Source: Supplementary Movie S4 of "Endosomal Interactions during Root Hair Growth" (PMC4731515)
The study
The authors film early and late endosomes carrying fluorescent markers in living root hairs of Arabidopsis thaliana seedlings, using spinning disc microscopy, and track them to measure their distribution, size, movement and behaviour relative to one another at different stages of root hair development.

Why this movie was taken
It is a re-centred version of the recording in Movie S3, made to look closely at late endosomes. The marker is GFP-2xFYVE, which binds the lipid PI-3P mainly in late endosome membranes; it is shown here as white on black. No drug treatment is mentioned; the root hair is probably a growing one, and the related figure is from a single optical slice. Tracking data were used to shift each frame around the position of one endosome, so that endosome's own travel through the cell is removed and the surroundings shift instead. Single small panel; the printed clock runs from 0.0 to 64.3 s over 211 frames (about 0.3 s apart). No scale bar is visible in the frames supplied.

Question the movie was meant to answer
How do late endosomes in a root hair move relative to one another over about a minute?

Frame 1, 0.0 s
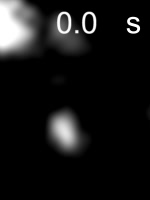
Late endosomes in this root hair are maintaining membrane rich in PI-3P, the lipid that the tandem FYVE domains of GFP-2xFYVE bind, so each bright body marks one such compartment or several too close to resolve. In plants these are mainly multivesicular bodies, which mature from the trans-Golgi network/early endosome, sort membrane proteins into internal vesicles and deliver them to the vacuole. A growing hair depends on this route because tip secretion adds membrane and proteins, some of which must be retrieved or degraded. Myosins on actin bundles, together with cytoplasmic streaming, normally carry endosomes along the shank.

Re-centring on one endosome removes its own travel. The wider view of the same hair (Movie S3) indicates that this view is also turned so that the line from the reference to its neighbour keeps one direction. Changes in distance therefore report relative motion: steady spacing would suggest shared transport or tethering, and divergence independent movement. Sideways sweeps of other bodies can simply mean that the two endosomes have turned or moved.

At the start, one well-separated endosome, the reference, is elongated with a faint shoulder, which could be a small attached partner, a membrane extension or blur from motion. A far brighter, lobed mass lies some distance away, probably clustered endosomes or one large PI-3P-rich compartment. The dimmer body beside it may carry less PI-3P or sit outside the optical slice. The surroundings are cut to black by the display, so they say little about free cytosolic reporter. A single frame cannot show whether any of them interact.

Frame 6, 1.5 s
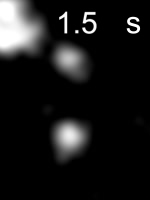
The neighbouring late endosome is now moving independently, away from the bright cluster and toward the reference endosome. It held its place for most of the first second, extended a faint projection toward the reference at 0.9 s, and then its main body followed, closing roughly a fifth of the gap by 1.5 s. The cluster kept about its original spacing from the reference, so the neighbour shares its motion with neither. A pause followed by a short directed run would fit myosin pulling on actin, though local streaming could also do it. The projection may be membrane drawn out ahead, a small second endosome or motion blur. A weak bridge of signal to the cluster at 1.2 s was gone 0.3 s later, too brief to show tethering.

The neighbour also brightened, more likely by entering the optical slice than by making PI-3P this fast, which favours the focus explanation for its earlier dimness. The reference's outline changes from frame to frame, so its initial shoulder was probably not a stable partner.

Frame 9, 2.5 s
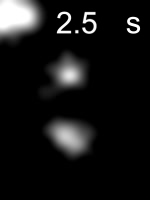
The neighbouring late endosome is still closing on the reference, again in a pause-and-run pattern: it held its spacing until 1.8 s, took most of its step by 2.1 s, then slowed, removing about another fifth of the gap. The bright cluster meanwhile recedes from the pair, but it is not the one travelling. In the wider Movie S3 view it hardly moves, while the reference advances toward the hair tip by about a third of the pair's spacing and the neighbour, moving the same way but farther, catches up. Two endosomes leaving a nearly stationary cluster fit motor-driven runs on actin better than uniform streaming, though local flow remains possible.

The cluster showed a dimmer interior at 1.8 and 2.1 s, which could mean several endosomes packed around a gap, one large compartment with PI-3P at its rim, or image noise. The reference is now drawn out obliquely, probably by motion or changing orientation. The neighbour's faint side projection appears only at 2.5 s, and dark space still separates it from the reference, so contact is not yet evident.

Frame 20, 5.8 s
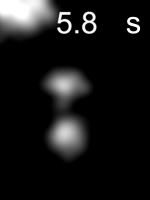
The neighbouring late endosome is approaching the reference in back-and-forth steps, not the one-way run suggested earlier. It backed off by 3.1 s, stayed there through 3.7 s, returned quickly by 4.3 s, held until 5.2 s, then stepped closer. The gap is now about a fifth smaller than at 2.5 s. Such reversals fit competing or intermittent motor pulls on actin, or jostling by local flow, better than steady transport.

A faint bridge of PI-3P-positive signal now joins the pair. It could be a membrane tether, a small endosome between them or overlapping blur. The near-touch at 4.3 s reopened to a dark gap within 0.3 s, so stable docking or fusion is not shown; both bodies remain distinct.

Between 4.6 and 5.2 s the bright cluster appears to sweep sideways while the pair's spacing barely changes. In Movie S3 the cluster stays almost still while the line between the two endosomes turns by some 30 degrees from 3.7 to 5.8 s. Because this view follows that line, the sweep mainly reports the pair turning about each other, not the cluster moving.

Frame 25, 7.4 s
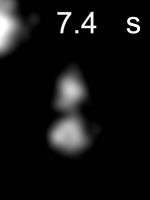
The neighbouring late endosome and the reference now stay close together as a pair, after several seconds of approach and retreat. Their spacing shrank by about a tenth by 6.1 s, dipped further at 7.0 s and partly reopened by 7.4 s. PI-3P-positive signal links them throughout, though it weakens at 6.7 s and is only a narrow neck at 7.4 s. This persistence makes a chance one-frame overlap less likely and fits a flexible tether or docking, but blur between two very close bodies could still produce the neck. Both keep separate bright bodies, so they have not visibly fused. Their outlines change too quickly to show stable membrane extensions.

The bright cluster appears to slide sideways past the pair, mainly after 6.7 s. Movie S3 shows the cluster almost in place and the pair's line turning back the other way, so the slide comes mainly from the two endosomes moving round each other in a view that turns with them. The pair stays together through this turn, probably because the two share a track, a local flow or a physical link.

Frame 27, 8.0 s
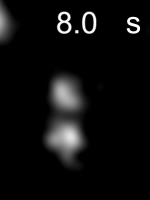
The two paired late endosomes are holding together while the bright cluster passes out of view. Their bright centres drew a little closer by 7.7 s, when a broader PI-3P-positive bridge joined them, then returned to nearly the earlier spacing by 8.0 s with a dimmer bridge. This rebound fits a compliant tether or shared confinement better than progressive fusion, and both bodies remain distinct, although blur between close neighbours could still supply the bridge.

Each endosome also changes outline. The one nearer the cluster has a projection pointing away from its partner at 7.7 s that is gone by 8.0 s, when the other bears a curved tail on its far side. These could be brief membrane extensions pulled by motors, passing small endosomes, motion blur or image noise.

Only the cluster's edge remains in view, and its slight reappearance at 8.0 s is not good evidence that it reversed: Movie S3 shows it nearly stationary, and a few degrees of turning by the pair is enough to carry its edge in and out of this small field. What the interval shows is the pair keeping its own spacing while it turns.

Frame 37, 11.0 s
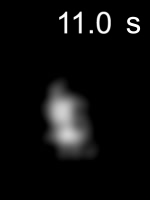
The paired late endosomes stretch apart and then pull together into their closest contact so far. Their bright centres widened by roughly a quarter to 9.5 s, shrank by about a third by 10.1 s, reopened slightly, then dropped sharply to a little over half the 8.0 s value by 11.0 s.

At the widest spacing, a curved strand of PI-3P-positive signal still spanned the gap. That strengthens the case for a deformable membrane link, though a small third endosome between them could look the same. Repeated stretch and recoil would fit opposing pulls by myosins on actin, with the link limiting separation.

By 11.0 s their outlines merge, with a dimmer strip along one side, but two bright centres persist. This is probably tight docking or overlap, and fusion is not shown. The elongated, dimmer bodies at 10.4 s could be stretched membrane or motion blur.

The cluster's edge re-entered at 8.6 s and was essentially lost by 8.9 s. In Movie S3 it stays put while the pair's line wavers by a few degrees and then turns on, so this flicker shows the pair turning and not a return of the cluster.

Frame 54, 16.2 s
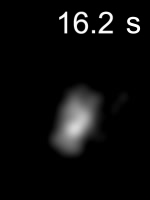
The paired late endosomes remain in close contact for these five seconds, shifting against each other inside one continuous PI-3P-positive outline. Their bright centres drew closer by 12.9 s, parted by 14.4 s to roughly a third more than at 11.0 s, then closed again by 15.3 s. Even at the widest, the dip between them stayed filled with signal, and they never returned to their 8.0 s spacing, so adhesion or a short tether now seems likelier than a chance encounter.

The brighter partner switched between 12.9, 13.5 and 14.4 s. PI-3P is unlikely to turn over that fast, so the endosomes probably tilt or roll through the optical slice. Short projections around 13.5 s were brief and may be membrane extensions, small neighbours or noise.

By 16.2 s the pair leans the opposite way and shows one oblique bright ridge. The lean alone says little, because this view already turns with the pair, which in Movie S3 keeps circling in one direction at this time. The single ridge could mean stacking in depth, overlap or the beginning of fusion. Whether two centres reappear will help distinguish these.

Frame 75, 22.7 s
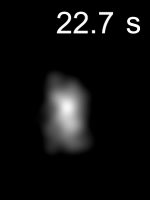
The paired late endosomes have not fused: two bright centres reappear, so the single ridge at 16.2 s was probably overlap or stacking in depth. They ease apart by about half to 19.6 s, stay fairly wide with one small dip until about 21.1 s, and close again to roughly their starting distance by 21.7 s. At the widest point a dim PI-3P-positive bridge still spans the gap, which again favours a compliant tether or adhesion, with myosin pulls or local flow the likely source of the stretching. The two brightest points almost meet at 20.5 s, but the bodies do not, and they are apart again 0.3 s later.

At 21.4 s the two bodies lie obliquely, distinct but joined along one side. By 22.7 s they merge into one ridge, with a bright peak and a dimmer shoulder. The peak outshines either body at 21.4 s, as expected if their signals overlap or they move into focus, so this merging is again weak evidence for fusion. In Movie S3 the pair keeps circling the same way through this period, so the small tilts seen here are not a swing back.

Extra lobes at 18.4 s and star-like projections at 19.6 s change from frame to frame. They could be membrane extensions, small neighbouring endosomes, motion blur or noise.

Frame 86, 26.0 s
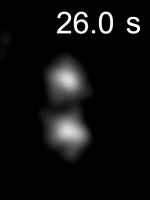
The paired late endosomes come apart again, in two quick steps separated by a hold, so the merged ridge at 22.7 s was another overlap and not fusion. Two dimmer bodies replace its single peak by 23.3 s, and they part further by 23.9 s. Their spacing then barely changes until 25.4 s, before jumping by almost half to 26.0 s. A hold followed by sudden release would fit a link resisting myosin pull or local flow and then yielding, though no force is visible here.

During the hold, a curved PI-3P-positive strand joins them, and at 25.4 s one endosome is hooked toward its partner. This could be membrane drawn out between them or a small third endosome. By 26.0 s both bodies are compact and only a very faint bridge remains, so the link has thinned, moved out of focus or begun to detach. Recoil would support a surviving tether.

A dim body, probably an out-of-focus endosome, comes nearer by 25.4 s and then moves off without joining the pair.

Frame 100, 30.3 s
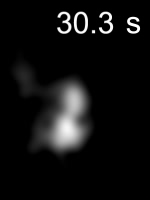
The paired late endosomes recoil after their wide separation, so the link that looked nearly lost at 26.0 s had probably survived. They stayed far apart at 26.7 s, closed by about a quarter at 27.6 s, sprang back to almost the full gap by 28.2 s, then repeated the cycle: closer by 28.8 s, wide again at 29.4 s, and down to about 60% of the 26.0 s spacing by 30.3 s. PI-3P-positive signal spans the gap, broadening into a tapered neck at 29.7 s. This again suits opposing motor pulls or flow acting on a compliant tether. Two unequal bodies remain, so fusion is still not shown. The partner looks dimmer than the reference from about 26.3 s on, probably through different depth in the slice.

Faint bodies gather beside the partner at 28.2 s, then form a looped, chain-like signal touching it at 29.7 s. By 30.3 s a dim elongated body remains, joined by a very weak strand. These may be small or out-of-focus endosomes near the pair, or membrane drawn from the partner; whether they move with the pair will help distinguish docking from passing overlap.

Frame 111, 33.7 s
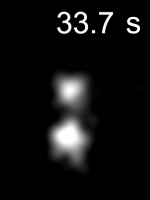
The paired late endosomes go through another complete cycle of approach and separation, without fusing. Their spacing widened by 30.9 s, then fell by at least a third to a tight contact at 31.9 s, where two bright centres remained inside one PI-3P-positive outline. They then parted in steps: a partial opening by 32.5 s, a pause, a second step at 33.1 s, another pause, and the largest step at 33.7 s, roughly doubling the contact spacing and approaching their 26.0 s maximum. Pauses followed by quick steps resemble the earlier hold and release, and fit a link or track that yields intermittently under motor pull or flow. The bridge is broad at 33.1 s and much fainter by 33.7 s, so the link is thinning or leaving focus; recoil will again be the test.

The dim body touching the partner was detached by 30.9 s, lay farther off as two faint pieces by 31.6 s, and was gone by 31.9 s. Placed in the wider Movie S3 view, it stays in roughly the same part of the cell while the pair moves and turns away from it, which favours a passing overlap over stable docking. The reference bears a forked tail away from its partner at 33.7 s, perhaps membrane pulled outward, small neighbours or noise.

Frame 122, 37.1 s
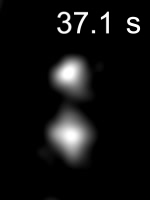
The paired late endosomes are moving apart in steps, and the strong recoil expected of a surviving tether has not come. After a small outward step at 34.3 s they settled back only to the 33.7 s spacing and held it through 35.5 s. They stepped out at 35.8 s, held again to 36.8 s, then stepped once more, so that by 37.1 s they are about a third farther apart, beyond their earlier maximum. This weakens the idea of a link with a fixed reach and suggests that it has loosened or lengthened as motors or flow pull the two apart.

The PI-3P-positive bridge was broad at 34.3 s and gave way to a dark gap at 35.8 s. Signal reached from the reference toward its partner again by 36.5 s, and a tapered point remains at 37.1 s with barely detectable signal beyond it. This could be membrane drawn out along a thin remaining link, or a small endosome between them.

The reference briefly showed two bright peaks at 34.9 s that merged again by 35.5 s. It may be a tight cluster or one compartment with uneven PI-3P, but detail this brief could also be noise in a strongly magnified spot.

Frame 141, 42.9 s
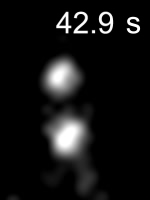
The paired late endosomes have stopped drifting apart and now keep a wide, nearly constant spacing, within about a tenth of the 37.1 s value throughout and about 2-4% below it at 42.9 s. Two independently driven bodies would be expected to diverge over nearly six seconds, so the pair probably shares a track or flow, or has reached the limit of a long link. In Movie S3 the two hover together in one part of the shank for much of this time, so a steady gap here need not mean long-range joint travel. This tempers my suggestion that the link was giving way, though PI-3P-positive signal crosses the gap only at times: a strand at 38.0 s, a dark gap at 38.9 s, a faint bridge at 41.0 s and dark again at 42.0 s.

A dim PI-3P-positive strand comes to lie against the reference on the side away from its partner, continuous at 42.0 s and forked and fainter by 42.9 s. It looks like a tail, but placed in the Movie S3 view its outer part keeps nearly the same position in the cell. It is therefore more likely a separate dim structure, such as small endosomes, that the reference has come beside than membrane pulled behind it. The off-centre dim spot in the reference at 38.9 s is too brief to identify a lumen.

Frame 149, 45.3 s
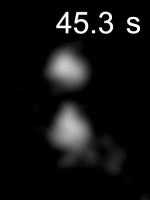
The paired late endosomes spring apart and recoil around the wide spacing they had settled into. Their bright centres separated by about a fifth at 43.2 s, dropped to a little below the starting distance by 43.8 s, when a narrow PI-3P-positive neck joined them, and were within about 5% of it by 45.3 s. This return favours a long, compliant link over simple drifting. About half of the jump may be internal: the bodies as a whole parted by only about a tenth, and at 43.2 s the partner left dim lobes toward the reference, so it may have stretched or be several packed endosomes.

The dim strand beside the reference narrows from a broad taper into a beaded strand by 44.4 s, ends in a ring by 45.0 s and has broken into faint pieces by 45.3 s, while swinging round to one side. Its outer end holds nearly the same place in the cell in Movie S3 as the pair moves off and turns, so the swing reports the pair's motion. The breakup favours a chain of small endosomes, or a tubule not carried by the reference, losing contact as the reference leaves.

Both endosomes dim together at 45.3 s, probably through a shared change of depth or fast travel, which would fit joint movement better than PI-3P loss.

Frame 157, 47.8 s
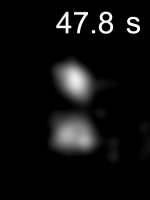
The paired late endosomes keep their wide spacing until about 47.2 s, then draw roughly a tenth closer by 47.8 s. This small approach fits the loose coupling seen before, through shared transport or a long link. Both began to brighten again by 45.6 s, which supports a brief change of depth and not PI-3P loss at 45.3 s.

The bridge is now ambiguous: faint PI-3P-positive signal joins the pair at 46.6 s, the gap is dark at 46.9 s, and at 47.5 s a small dim body sits beside the gap, touching both, before appearing as a separate spot at 47.8 s. Some earlier "bridges" may therefore have been small endosomes passing between them.

Each endosome also shows uneven peaks: two in the partner at 46.9 s, and lobes and then side-by-side peaks in the reference by 47.8 s. These change with every frame, so noise is as good an explanation as packed endosomes or PI-3P patches around a lumen. The dim strand beside the reference breaks into scattered beads that fall away to one side. In Movie S3 the beads remain near their old place as the pair moves on, which favours small separate endosomes over one tubule attached to the reference.

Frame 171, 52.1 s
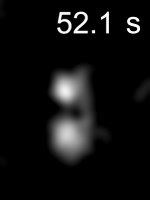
The paired late endosomes are drawing together again after holding their wide spacing, as expected of bodies that stay loosely coupled. The gap widened slightly to 49.6 s, shortened by about an eighth between 49.9 and 50.2 s, then closed a little more and held, leaving it about a fifth smaller at 52.1 s than at 49.6 s.

The PI-3P-positive bridge comes and goes until 50.5 s, then is broad at 51.5 s. By 52.1 s a dim strand runs along one side of both endosomes, enclosing a dark space. Because it also extends past the partner, it may be a tubule or elongated third endosome lying alongside the pair and not a simple tether between them.

Another bright late endosome or cluster passes beyond the reference from 49.6 s, is beside it but farther out at 50.5 s, and is gone by 51.5 s. Movie S3 shows it moving past on its own path while the pair stays behind, so their cohesion is selective, although its passage coincides with their first inward step and local flow could contribute. The reference's dim-centred ring at 49.9 s lasts one frame and does not establish a lumen.

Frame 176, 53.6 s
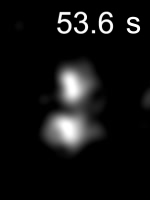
The paired late endosomes stay coupled while the PI-3P-positive structure beside them breaks up. The side strand had shrunk to a stub on the dimmer endosome by 52.4 s, and at 52.7 s a dark gap almost separates the bodies. So it was not a lasting scaffold, and was more likely a passing or remodelling tubule, or a string of small endosomes.

Losing it did not free the pair: their spacing widened slightly to 53.0 s, then returned to about its 52.1 s value. The brighter endosome drew out a tapered neck toward its partner at 53.3 s, and a dim bridge remains at 53.6 s. This fits a short, renewable contact, though blur between neighbours could contribute.

By 53.6 s both endosomes carry similarly slanted bright ridges. Rapid joint travel during the exposure is an unlikely cause, because Movie S3 shows the pair hovering nearly in place at this time; noise or a small shared tilt would do. The dimmer endosome's side projection persists as a rounded lobe, possibly a small endosome or remnant of the strand.

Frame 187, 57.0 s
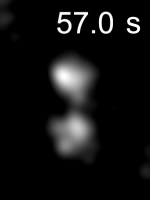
The paired late endosomes stay coupled, with a spacing that flickers by about a tenth either way and no net trend. At 57.0 s they are at the wide end of that range: their brightest points are roughly a fifth farther apart than at 56.4 s, but a similar width at 56.1 s closed again within 0.3 s. Part of the jump is internal, because the brighter endosome's peak moves to its far side while its body tapers into a PI-3P-positive neck reaching its partner. Membrane drawn out by opposing motor pulls or flow would fit, though a small endosome or blur in the gap could look similar.

The side strand had not gone for good: a dim arc spans the gap at 54.2 s, then a small round spot lies beside the gap at 54.8 s and a short separate strand at 55.1 s. This favours small endosomes or a remodelling tubule repeatedly coming alongside.

The dimmer endosome shows three unequal lobes at 57.0 s, which could be a tight cluster or patchy PI-3P, but detail this fine rarely lasts from one frame to the next and may be noise. Both bodies dim by 56.4 s but only the brighter recovers fully, so they probably tilt to different depths.

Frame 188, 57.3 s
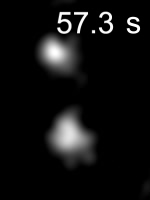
The paired late endosomes are abruptly pulling apart: their brightest points are about half again as far apart after only 0.3 s. Unlike at 57.0 s, this is not mainly an internal shift of signal, because the whole brighter endosome has moved away and become more compact. The PI-3P-positive neck has given way to a dark gap, but the brighter body trails a very faint tail and its partner is drawn to a point, both facing into the gap. This would fit a membrane link stretched too thin to detect, or one that has just parted, under opposing myosin pulls or local flow. Small endosomes left between them could look similar.

The partner's three lobes now blend into one brighter body with two short stubs on its far side, so at least part of that lobed structure was transient, probably through rotation or refocusing. Earlier dark gaps were followed by recoil, so detachment is not yet shown; whether the pair closes again is the test.

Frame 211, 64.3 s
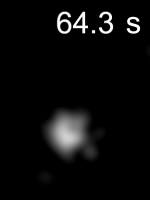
The paired late endosomes part company, ending almost a minute of close association without fusing. The brighter one moves off to about half again the 57.3 s spacing by 58.5 s. It drifts partway back, to about a quarter above that spacing at 61.9 s, then retreats and is out of view by 64.3 s. No PI-3P-positive bridge reappears, even when it bears a faint projection toward its partner at 61.9 s. Recoil to close contact therefore failed this time, suggesting that any link was lost or too weak against motor pulls or flow. The partial return could still reflect a shared track or streaming. The final loss is departure from this small field and not a change of depth: in Movie S3 the departing endosome stays visible, travels toward the base of the hair and comes up against another bright late endosome.

The remaining endosome, the re-centred one, keeps changing outline. Its dim spots at 61.9 and 63.1 s could be a tight cluster or PI-3P around lumens, but they last only a frame or so and noise can make them. Small faint bodies lie beside it at the end. The movie thus shows prolonged but reversible association; whether a tether caused it stays unproven.

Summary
Late endosomes in a root hair carry PI-3P, which GFP-2xFYVE binds, and are known to sort membrane proteins toward the vacuole while myosin on actin and streaming move them. Here, two late endosomes formed a loose, long-lasting pair and separated without visibly fusing. The neighbour left a bright, nearly stationary cluster and approached the re-centred endosome in steps from about 1 to 5.8 s. By 8.0 s the two were paired. They repeatedly stretched and recoiled, with tight contact at 11.0, 16.2 and 31.9 s, but separate bodies returned each time. From about 37 to 47 s they kept a wider, fairly steady spacing, then drew closer by 52.1 s. At 57.3 s they pulled apart abruptly; a partial return by 61.9 s failed to restore contact, and only the re-centred endosome remained in view at 64.3 s. The wider view of the same hair (Movie S3) shows what re-centring hides: the pair ran together toward the tip over a distance several times its own spacing, then hovered, while the two circled each other by about one full turn. Shared transport is therefore well supported; a compliant tether may act as well. The movie shows neither motors nor tethers.

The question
The movie answers well for one pair. Late endosomes can approach in steps, stay together for most of a minute while changing spacing several-fold, and then separate. Pairing is visible at 8.0 s, close contact at 30.3 s, wider spacing at 47.8 s and loss of the partner at 64.3 s. Cohesion is selective: the cluster (0–8.9 s) and another bright body (49.6–51.5 s) did not join. This view is turned with the pair as well as centred, so only distances can be read directly; sideways sweeps of the cluster and of dim bodies mostly report the pair's own turning and travel. Movie S3 supplies the directions, and shows that the partner was the one that left at the end, toward the base of the hair. A single slice hides depth, and there is no scale bar, so speeds are unknown. One pair cannot show typical behaviour.

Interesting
First, the pair recoiled after wide separations (26.0–30.3 s) and reopened after apparent merging, even while running and circling together. I am confident of the close association and joint travel, but only moderately of a physical link. In Movie S6, by contrast, endosomes that cluster or fuse stay as one body for several seconds. Fast volumetric imaging could compare relative displacement with chance neighbours; actin disruption and mutants in endosomal tethering complexes could separate transport from tethering.

Second, faint strands, beads and small bodies repeatedly appeared beside the pair (30.3, 42.0–47.8, 52.1 and 64.3 s). The tail-like strand of 42–48 s and the dim body of 28–31 s kept roughly their places in the cell while the pair moved, so they were probably separate small endosomes or tubules that the pair met, and not membrane trailing from it. Their identity is unknown. Super-resolution or correlative electron microscopy, with retromer or sorting nexin markers, could test this.

Third, the endosomes showed changing lobes, paired peaks or dim centres (38.9, 47.8, 61.9–63.1 s). These could be tight clusters, PI-3P around lumens or patchy PI-3P, but they hardly persist over 0.3 s, so noise in strongly magnified spots is at least as likely. Late endosomes are generally 0.1–0.6 µm across (PMC7203423), so a lumen would often be too small to resolve here. My confidence is low. A second late endosome marker, a luminal cargo and photoconversion of one body could distinguish these and detect content exchange.

